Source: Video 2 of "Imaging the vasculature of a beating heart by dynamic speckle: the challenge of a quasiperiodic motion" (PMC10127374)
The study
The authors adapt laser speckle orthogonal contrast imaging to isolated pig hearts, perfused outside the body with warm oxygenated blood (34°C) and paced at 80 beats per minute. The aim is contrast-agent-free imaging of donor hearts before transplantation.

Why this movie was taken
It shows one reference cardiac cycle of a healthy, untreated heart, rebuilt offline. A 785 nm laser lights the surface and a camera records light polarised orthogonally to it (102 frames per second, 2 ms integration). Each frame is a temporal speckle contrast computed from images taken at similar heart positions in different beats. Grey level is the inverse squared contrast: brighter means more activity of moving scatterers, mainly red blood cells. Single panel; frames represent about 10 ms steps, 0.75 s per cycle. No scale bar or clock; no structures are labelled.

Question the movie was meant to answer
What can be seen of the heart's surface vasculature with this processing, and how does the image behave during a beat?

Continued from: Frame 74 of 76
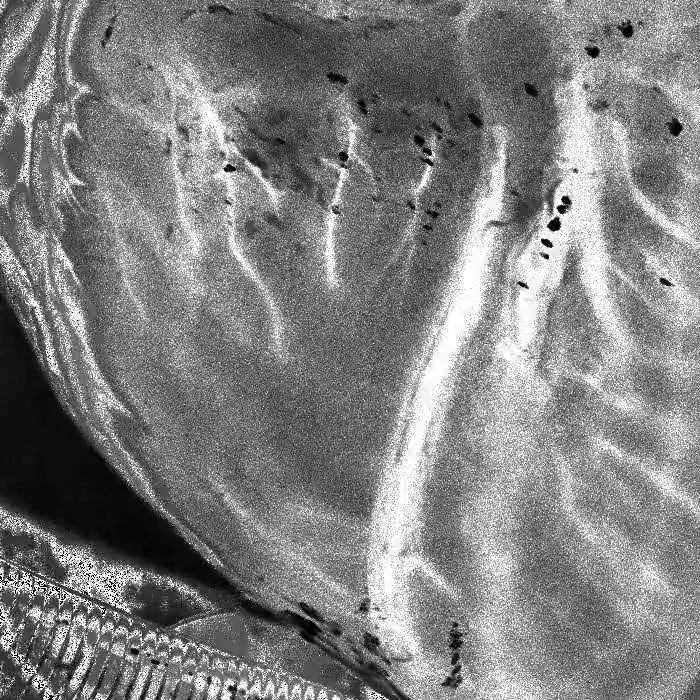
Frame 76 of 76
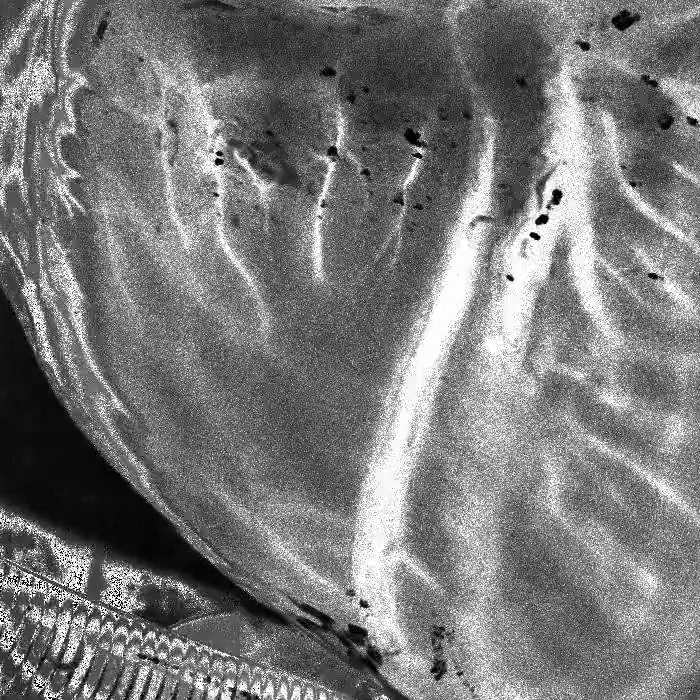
The heart is still swinging as a nearly rigid whole, probably in the filling part of diastole, while both large trunks carry strongly active blood. Over about 20 ms the trunks, left-flank twigs and right-flank branches shift by similar amounts toward the left flank and slightly toward the base, with no sign of slowing.

The long trunk loses its streaked left margin and becomes a smooth, broad vessel. Left-flank twigs sharpen, one showing two hair-thin terminal limbs, and right-flank branches separate from darker muscle. Better position matching explains this most simply: a near-rigid shift is easier to match than deformation. Faster twig flow is possible but not needed.

The drift leads back toward the opening motion, closing the beat. Surface vessels thus stay readable through much of it, but brightness mixes flow with wall motion. The long trunk's fading and refilling remains the best flow candidate, without proving it an artery.

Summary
The isolated heart pumps while its own coronary vessels perfuse its muscle. In beating hearts generally, contraction squeezes intramural vessels and relaxation restores inflow. Moving red cells raise speckle activity, but so does wall motion.

From 0 to about 0.13 s the trunks and fine branches were active while the wall's drift slowed, probably the end of early filling passing into diastasis. From about 0.18 s the wall drifted toward the left flank and slightly baseward, perhaps with atrial contraction. At 0.29 s the trunks and left-flank twigs dimmed and by 0.39 s they had recovered. The study's other movie of this heart, processed differently, lacks that dip in the trunks and main twigs, so it was probably imperfect position matching.

The wall then slid toward the lower margin from about 0.33 to 0.59 s, its basal part moving furthest. This was plausibly systole. Late in the slide the long trunk faded, and at about 0.55–0.61 s it barely stood out from muscle, while the forked trunk stayed active. Recoil followed, and the long trunk was broad again at 0.66–0.70 s. The other movie shows the same fade and return. By 0.75 s a nearly rigid swing had returned the heart close to its opening position. Without an ECG, these phases are inferred.

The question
The movie answers the question partly. It clearly shows that the epicardial vasculature can be seen without contrast agent: two large trunks, a fork, flank branches and hair-thin twigs (frames 1 and 76, sharpest twigs around frame 14). Most remain traceable while the wall moves (frames 30, 47, 67).

Visibility is uneven through the beat. Twigs fade at frame 30, streaks and doubled edges appear at frames 44–50, the long trunk nearly vanishes at frames 56–62, and right-flank branches merge at frame 63. The first two losses belong mainly to this processing; the third is shared with the other movie. The final frames nearly restore the opening pattern. Muscle brightness follows wall speed closely, so it cannot be read as perfusion. The movie alone does not prove which trunk is artery or vein, or measure flow.

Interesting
1. The long trunk fades, lowest at about 0.57–0.59 s, while the forked trunk and nearby twigs stay active, then refills during recoil. In open-chest dogs, flow in the anterior descending artery pauses in mid to late systole, while its companion vein flows from mid systole through most of diastole (PMC3692435). The long trunk could be that artery and the forked trunk the vein. Confidence is fairly high that red-cell speed changes, moderate that the long trunk is an artery. Record ECG, ventricular pressure and Doppler flow, then briefly clamp the arterial supply.

2. Muscle activity rises and falls with wall speed through the whole beat, with a rank correlation of about 0.8–0.95 in both movies, but the large trunks do not follow it. The muscle signal is probably dominated by motion, which in laser speckle generally causes perfusion to be overestimated (PMC9755276). Confidence is high for the association and moderate for the cause. Repeat with perfusion briefly stopped while the heart still beats, then with flow maintained and the heart arrested.

3. A band of lower left-flank muscle is dark at 0.13 and 0.29 s and darkens again within about 30 ms at 0.65–0.67 s, then almost disappears at 0.70 s. The last darkening appears in both movies while neighbouring vessels move fast, so it breaks the rule that faster wall means brighter muscle. It could reflect local phasic microvascular flow, or a patch that happens to match well between beats. Confidence is low for perfusion. Compare microsphere perfusion with strain maps.

